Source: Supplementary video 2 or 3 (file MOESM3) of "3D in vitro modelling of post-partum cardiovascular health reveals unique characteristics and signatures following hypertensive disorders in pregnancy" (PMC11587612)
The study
The authors mix human iPSC-derived cardiomyocytes, coronary artery endothelial cells and cardiac fibroblasts (2:1:1) into cardiac spheroids, embed them in collagen type 1 gel, and expose them for 96 h to 10% plasma taken from women five years after a normotensive pregnancy, gestational hypertension or preeclampsia.

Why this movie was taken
It is an example recording from the contractile activity assay. One spheroid is seen in greyscale transmitted light, with no fluorescent marker, on a Nikon Ti2 widefield microscope. The plasma is from the gestational hypertension group (if video 2) or the normotensive control group (if video 3). Single panel, 183 frames; the paper says each spheroid was recorded for 30 s. No clock or scale bar is visible in the frames shown.

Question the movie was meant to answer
Does the spheroid contract, and if so how often and by how much does its diameter change?

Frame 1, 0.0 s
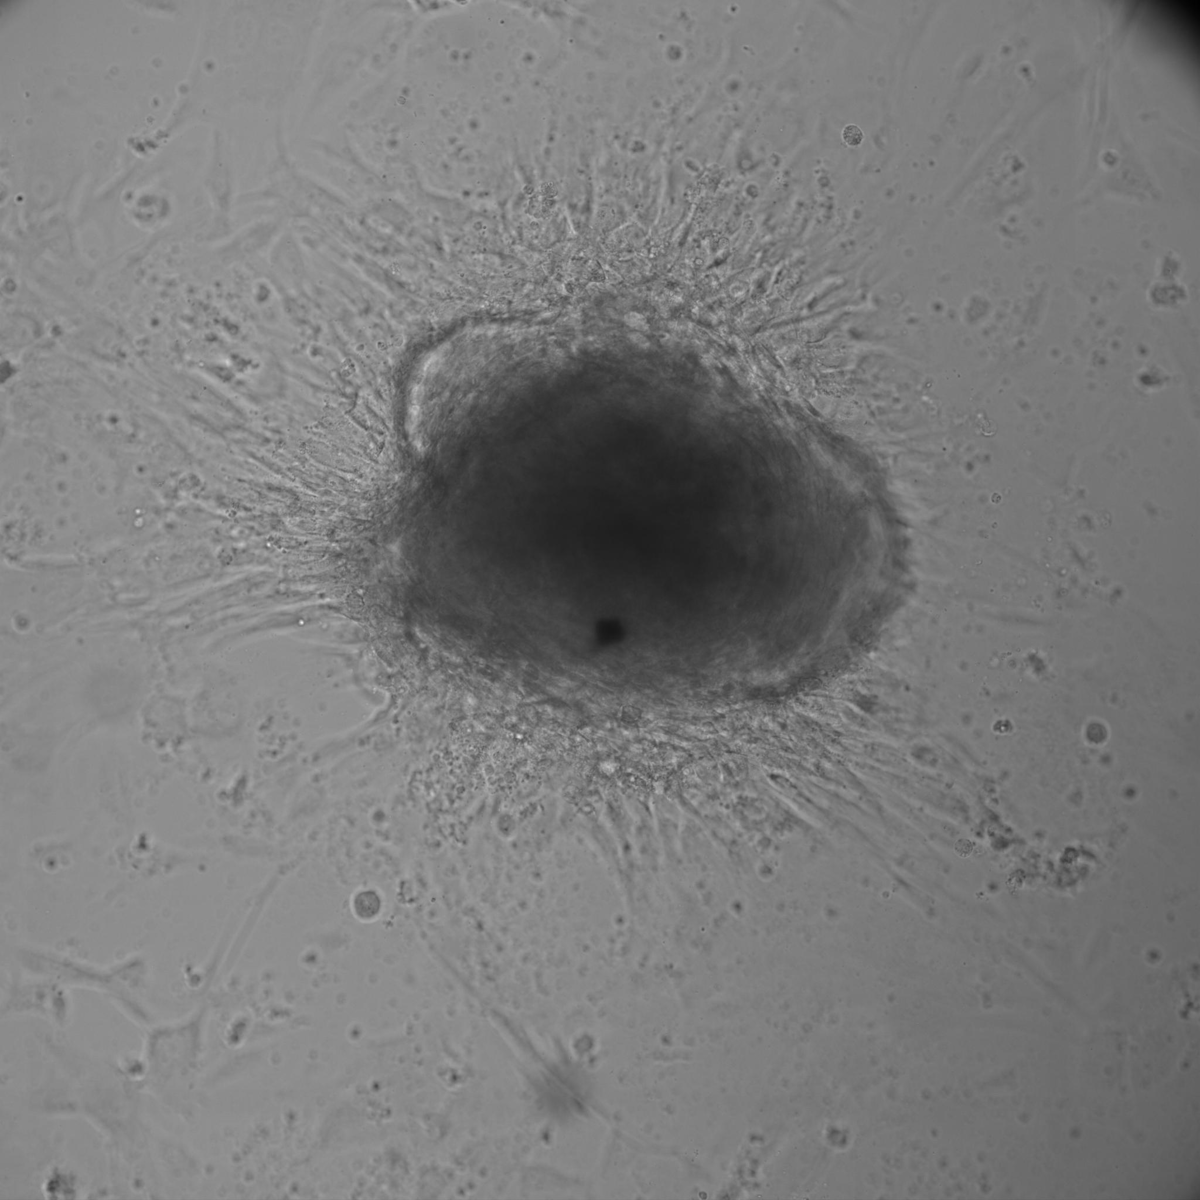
The cardiac spheroid is a miniature heart tissue in which iPSC-derived cardiomyocytes supply the force, while endothelial cells and fibroblasts supply paracrine signals and matrix. Immature cardiomyocytes of this kind typically fire spontaneously. Depolarisation opens L-type calcium channels, the sarcoplasmic reticulum releases more calcium and sarcomeres shorten; gap junctions spread the signal so that the tissue twitches as a unit, then relaxes as calcium is pumped away. The assay asks whether circulating factors in the women's plasma, after 96 h of exposure, have altered that beat's rate or strength.

The tissue is compact and anchored in its gel: the core is thick enough to block most transmitted light, and thinner, more translucent tissue bulges from one shoulder behind a smooth boundary. Elongated cells have left the spheroid and fan out radially into the collagen, densest along the flanks. They are probably mostly fibroblasts, which migrate readily along collagen, though without markers endothelial cells cannot be excluded. Their traction, together with the gel, probably loads the spheroid mechanically, so any twitch must pull against it. Rounded cells and fragments around it may be shed or dying cells.

A single frame cannot show whether the cardiomyocytes are resting, contracting or silent; rhythmic displacement of the spheroid edge would reveal beating.

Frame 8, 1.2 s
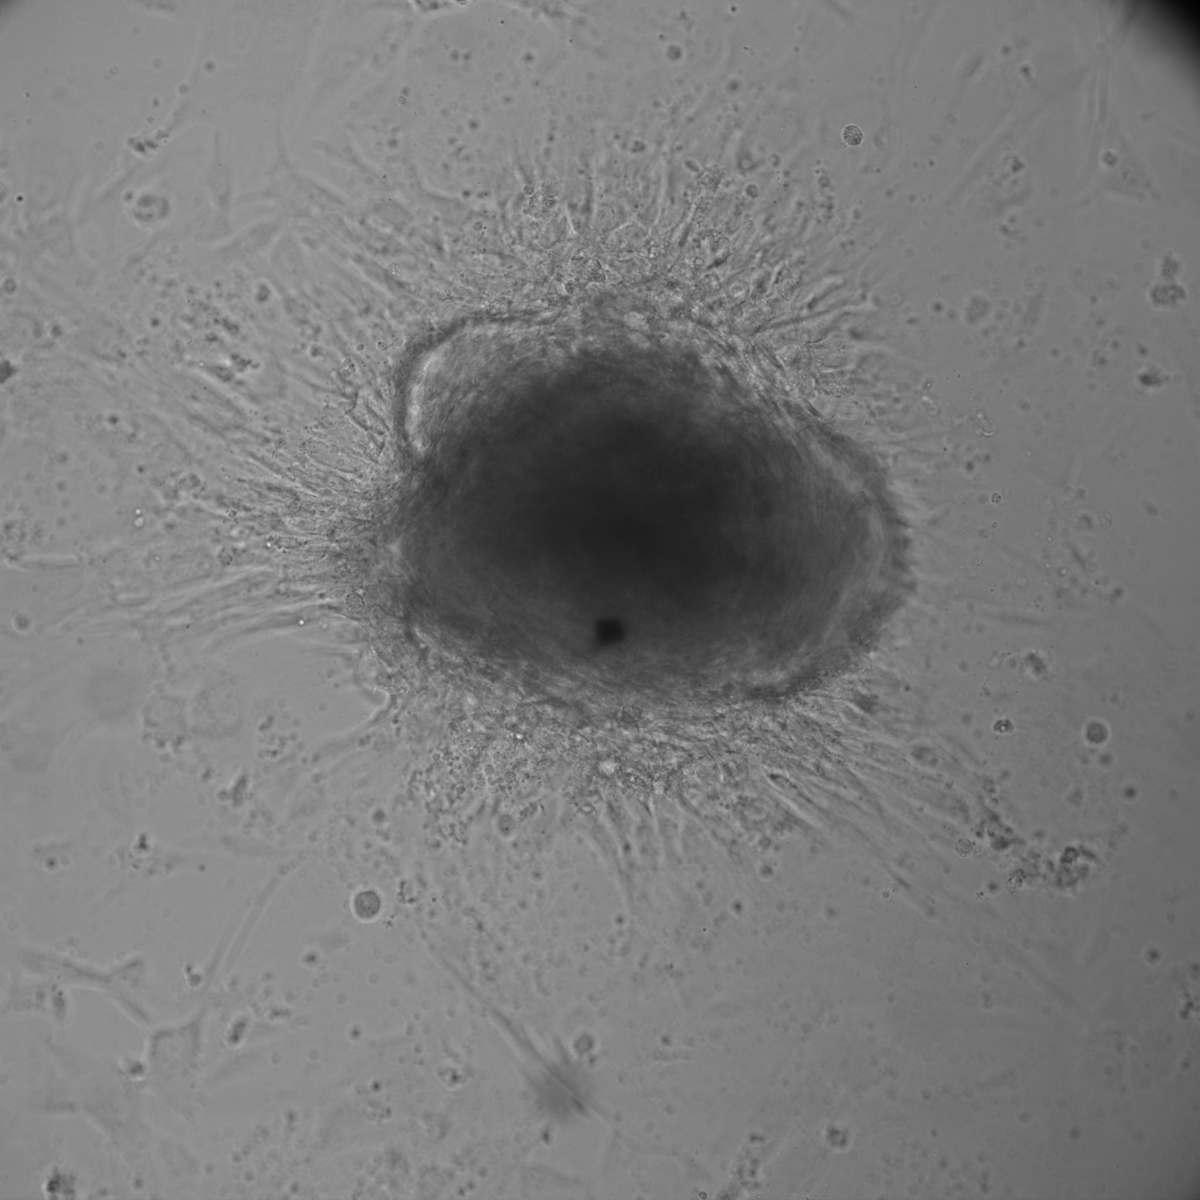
The spheroid did not visibly contract over these 1.2 s. Its outer edge, the translucent shoulder and the dark inclusion near its lower margin all hold position, and the outgrowing cells in the collagen are not tugged inward. Twitches in iPSC-derived cardiomyocytes usually last several tenths of a second, so a strong whole-tissue beat should have shown as a brief inward shift and recovery.

The simplest reading is that the cardiomyocytes are in a diastolic pause, with cytosolic calcium low and sarcomeres relaxed. That would fit a slow spontaneous rhythm, since intervals longer than a second are common in such immature tissue. Electrical silence, or beating too weak to move the dense core and its anchored rim, remains possible. Fibroblast migration is far too slow to register on this timescale, so the still outgrowth says nothing about whether those cells are active.

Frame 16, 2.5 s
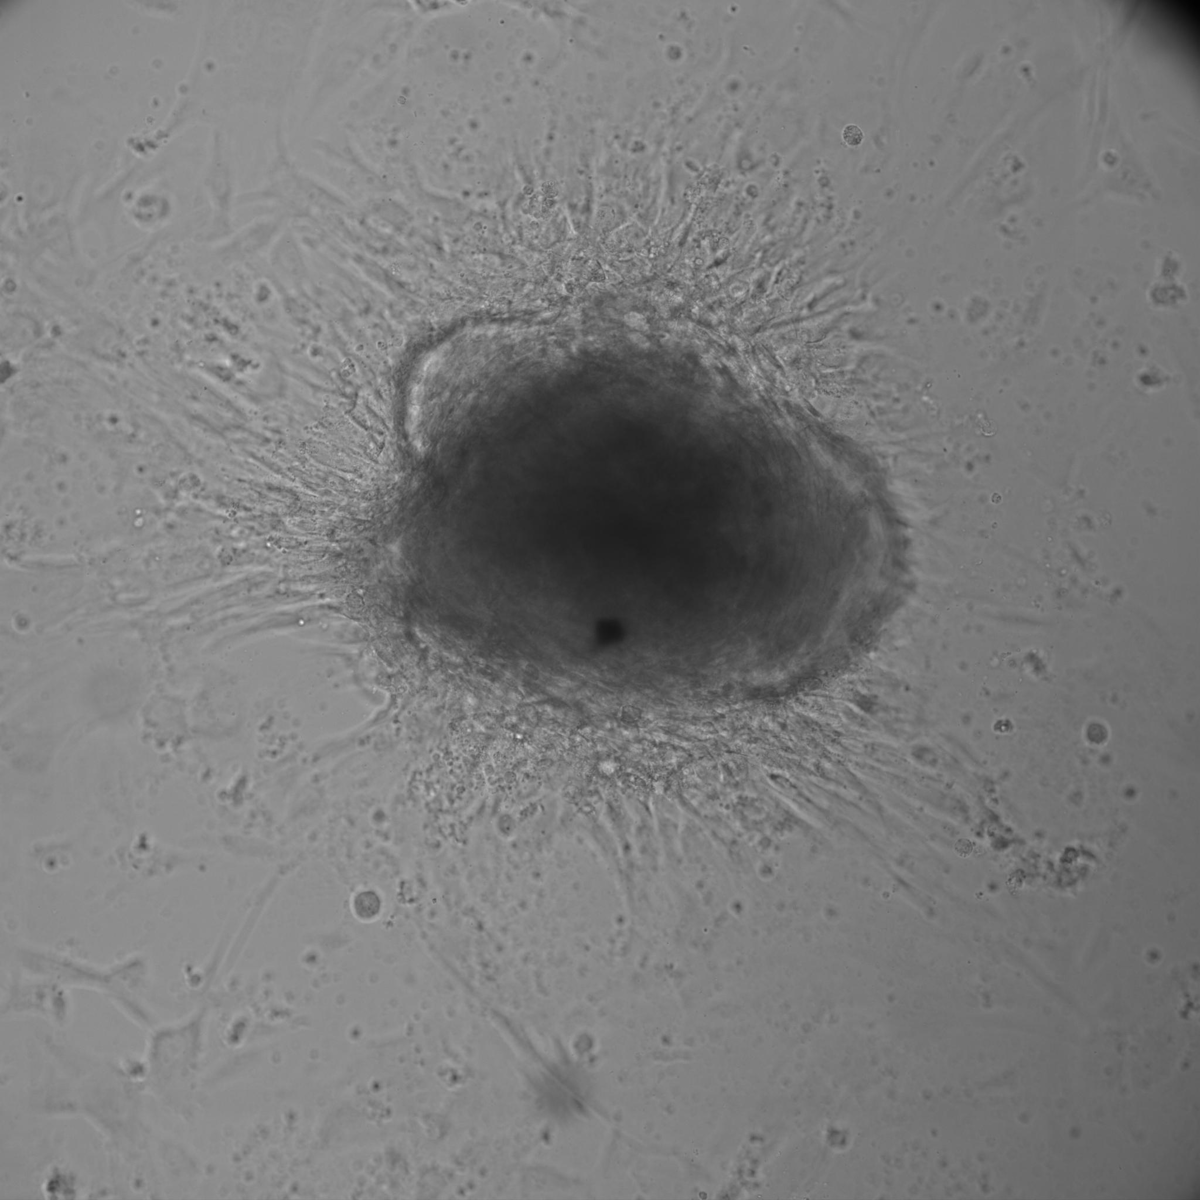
The cardiomyocytes have fired once and relaxed, giving the first visible twitch of the recording. The spheroid is at rest at 1.2 s. Deformation begins by 1.3 s and peaks near 1.5 s, when the translucent shoulder buckles toward the core, a bright fold appears at its corner and the dark inclusion shifts toward the nearest margin by about 0.5% of the spheroid's length. The shoulder is nearly rounded again by 2.0 s, and the tissue is at rest from about 2.3 s. Distant rounded cells hold still, so the tissue itself moved rather than the stage or focus.

Silent cardiomyocytes can now be excluded. An onset within about 0.3 s fits calcium-triggered sarcomere shortening and is far too fast for fibroblast migration. The return took roughly 0.6 s, slower than the rise, as expected if calcium removal and crossbridge detachment pace relaxation, though passive recoil of matrix and gel could contribute. The roots of outgrowing cells on the shoulder side are tugged slightly inward, so the twitch does load the surrounding anchorage. One beat gives no rate yet; the next will give an interval.

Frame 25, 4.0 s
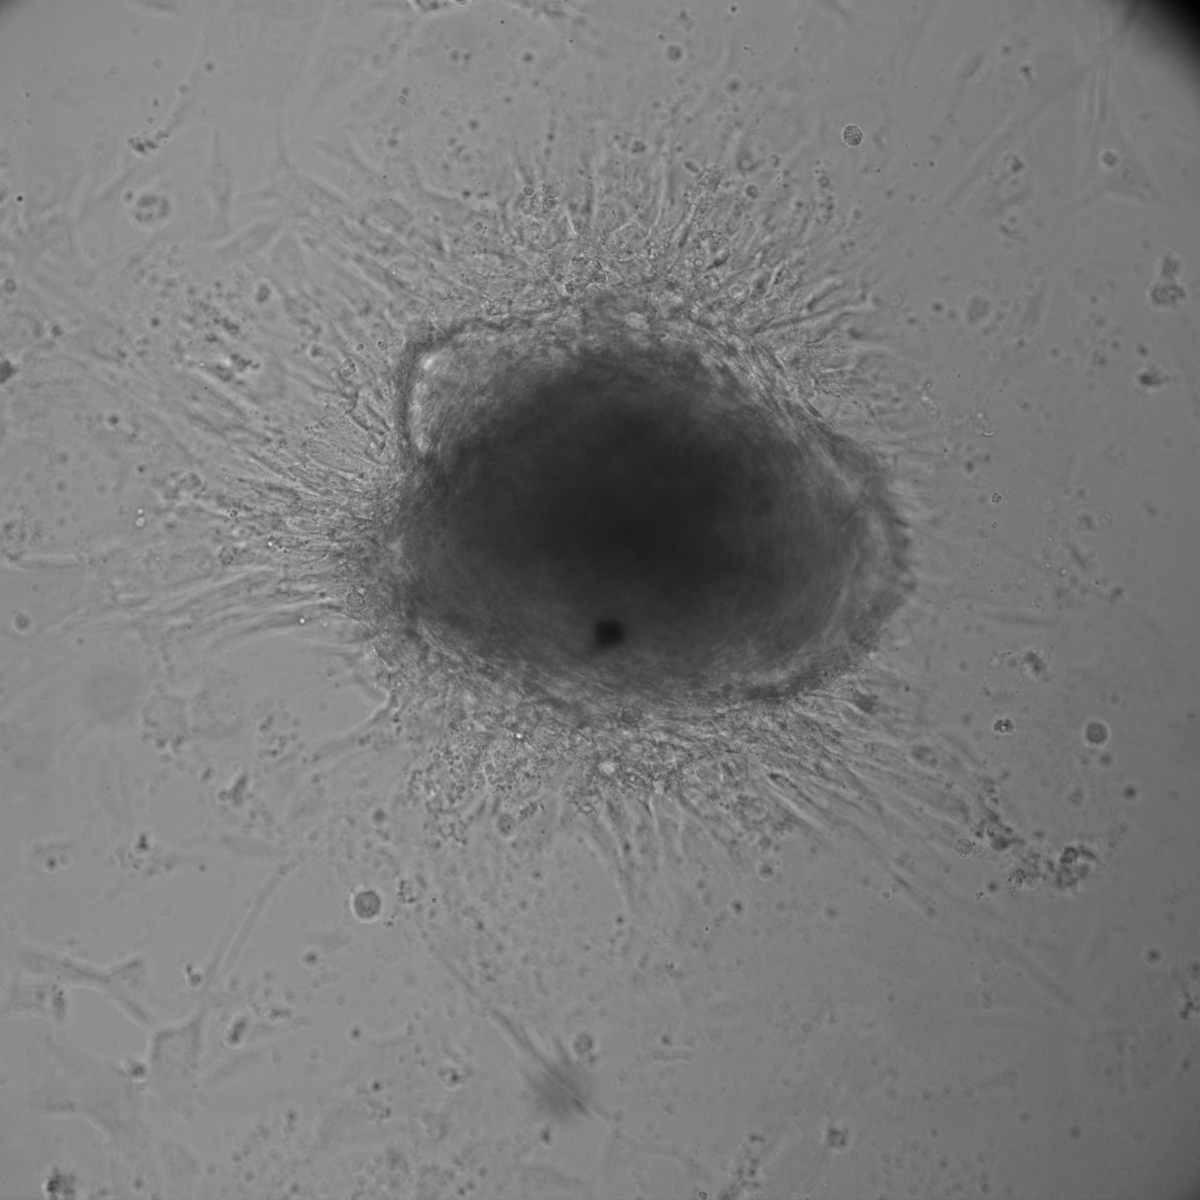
The cardiomyocytes have fired a second time, giving the first beat interval. The spheroid stays in diastole from 2.5 to 3.8 s. By 4.0 s the translucent shoulder has deformed as before: its smooth rim buckles and flattens, a bright fold appears at its corner, and the dark inclusion shifts toward the nearest margin. Distant rounded cells hold still.

The first onset was near 1.3 s and this one falls between 3.8 and 4.0 s, so the interval is about 2.6 s, or roughly 23 beats per minute. Isolated iPSC-derived cardiomyocytes have been measured at 12 to 66 per minute (PMC3984432), so this is slow but unremarkable. Deformation is nearly complete within one sixth of a second, which suggests near-synchronous recruitment of coupled cells.

The tissue changes shape more than it shrinks. Shoulder and opposite flank draw inward along the long axis, while the inclusion and the dark tissue on the other side of the core move apart across it, as expected if the tissue shortens in one direction and thickens in another at nearly constant volume. The outer outline barely narrows, probably because gel and outgrowing cells hold the rim.

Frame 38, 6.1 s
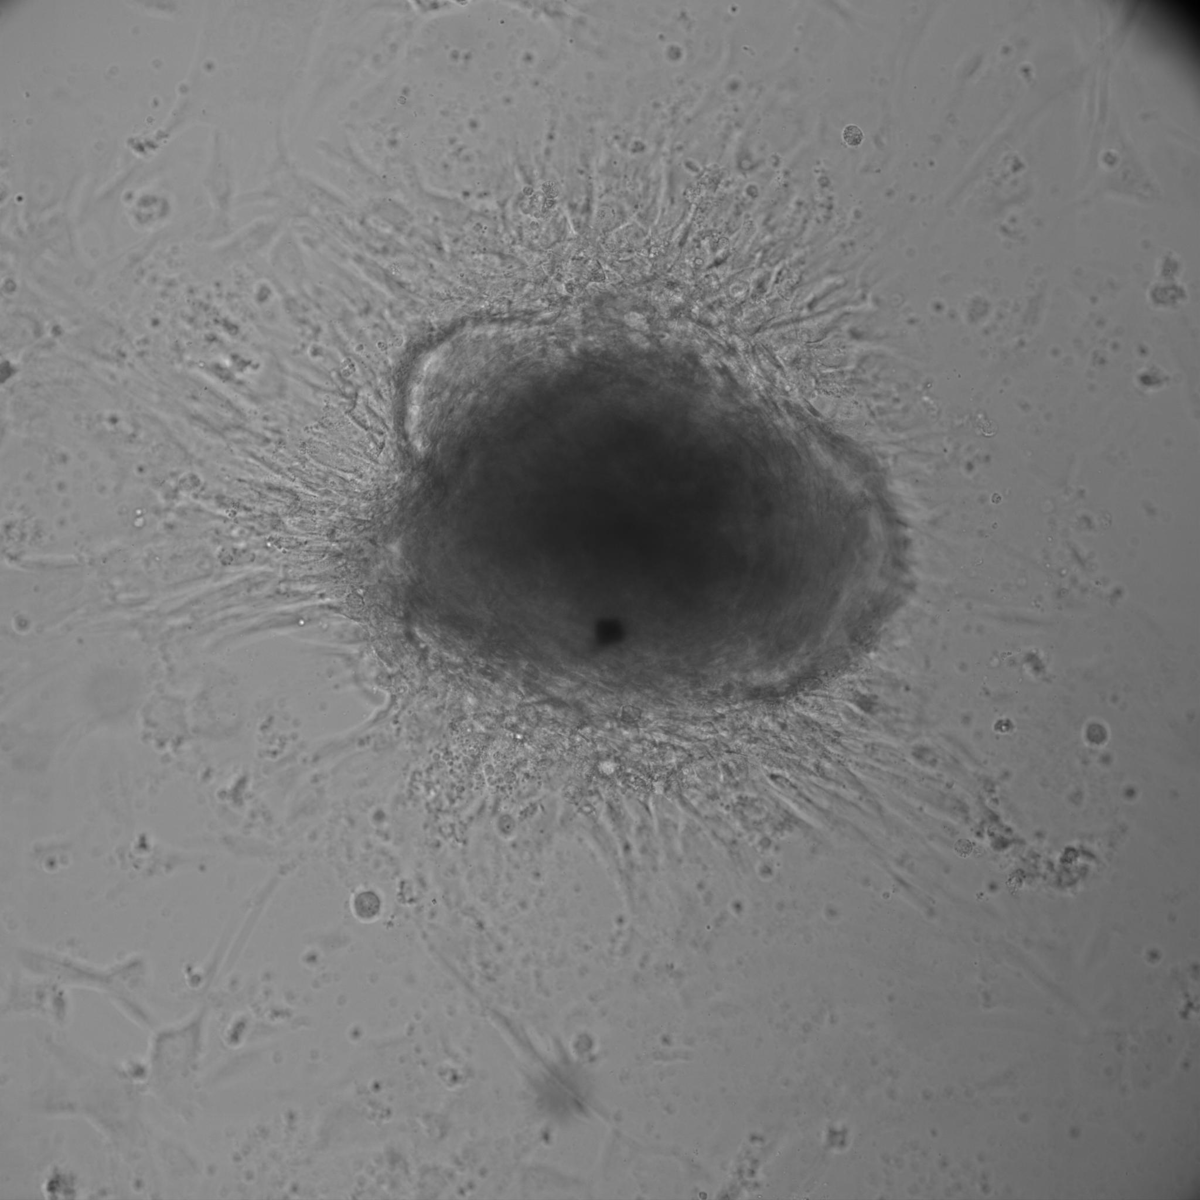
The cardiomyocytes have relaxed, and the spheroid is back in diastole. Shortening is held until about 4.1 s. The translucent shoulder is still creased at 4.3 s but rounds out by about 4.5 to 4.6 s: the bright fold at its corner opens into a smooth rim, and the dark inclusion moves back toward the core. With onset between 3.8 and 4.0 s, the twitch lasted roughly 0.7 s, and its recovery was slower than its rise.

Relaxation also takes longer than contraction in isolated iPSC-derived cardiomyocytes (PMC3984432). It fits calcium being cleared by SERCA and the sodium-calcium exchanger, processes that are often slow in such immature cells. As crossbridges detach, stretched matrix, gel and attached outgrowth probably help pull the tissue back to shape. The full return suggests elastic deformation rather than lasting remodelling.

No further twitch appears by 6.1 s, about 2.2 s after the second onset. With a first interval of about 2.6 s, the next beat is not yet overdue.

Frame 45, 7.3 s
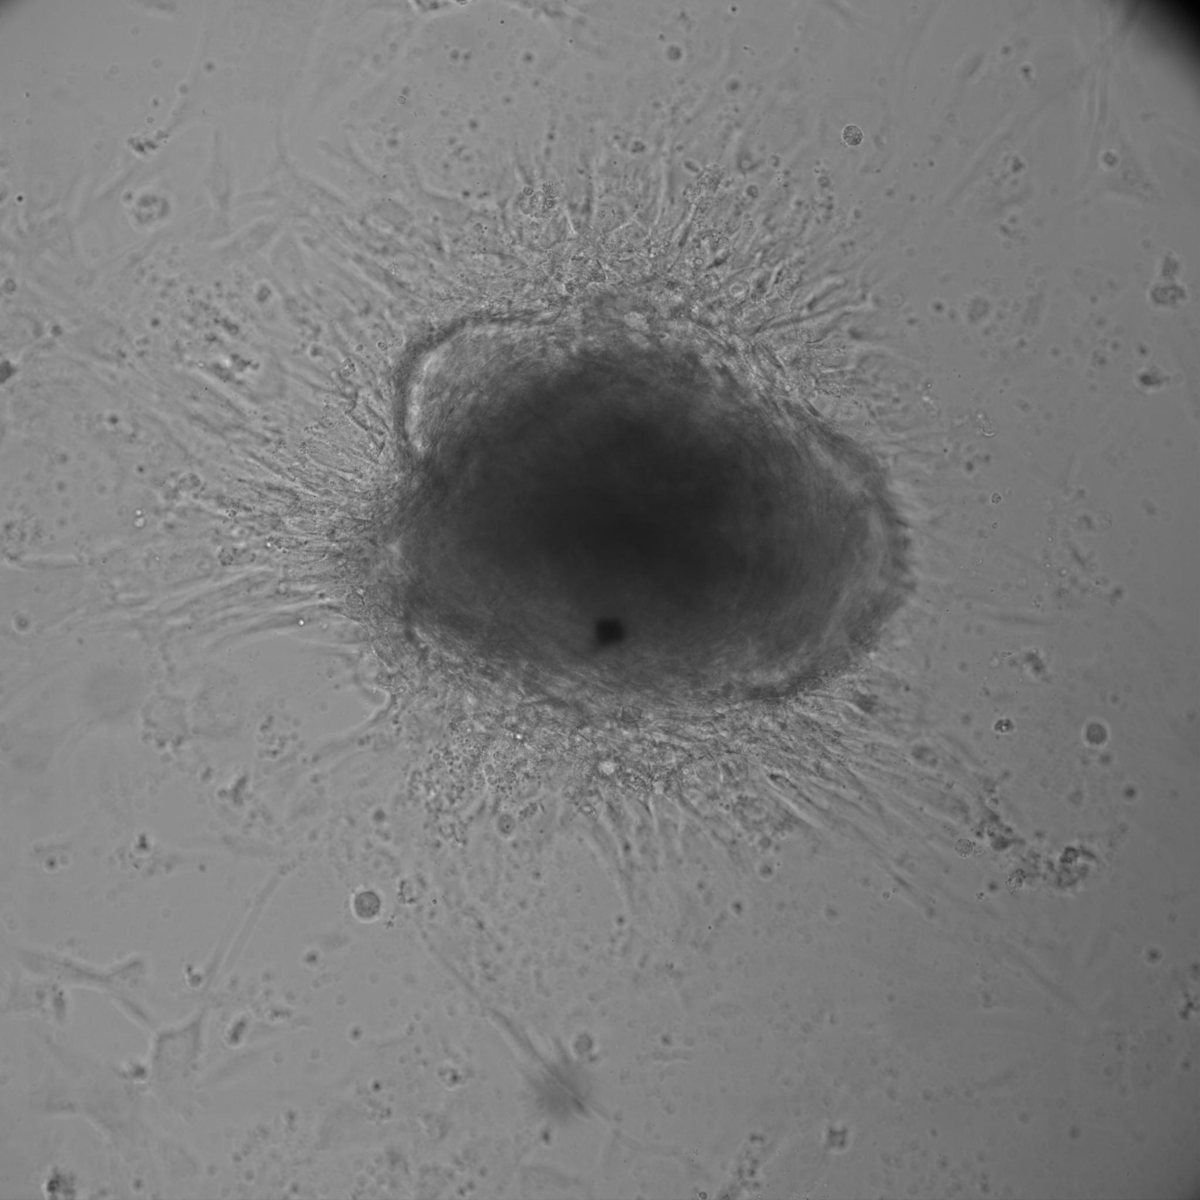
The cardiomyocytes have fired a third time and relaxed. The spheroid is at rest at 6.1 s; by 6.3 s the translucent shoulder has buckled, the bright fold is back at its corner and the dark inclusion has shifted toward the nearest margin. Shortening is held to about 6.4 s, then the shoulder reopens. A small residual deformation lingers at 6.8 to 6.9 s before the tissue reaches its resting shape by about 7.1 s, where it stays to 7.3 s.

The interval from the second onset is about 2.3 s, close to the first interval of about 2.6 s, so the tissue is beating near 24 to 25 times per minute. That is what a single dominant pacemaker region driving coupled cardiomyocytes would produce. The peak displacement matches the earlier beats, so a slightly shorter rest has not visibly weakened contraction. Relaxation took about 0.2 s longer than after the second beat. Slower calcium removal or slower crossbridge detachment could do this, but neither is visible without a calcium reporter, and at this frame rate one or two frames carry the difference.

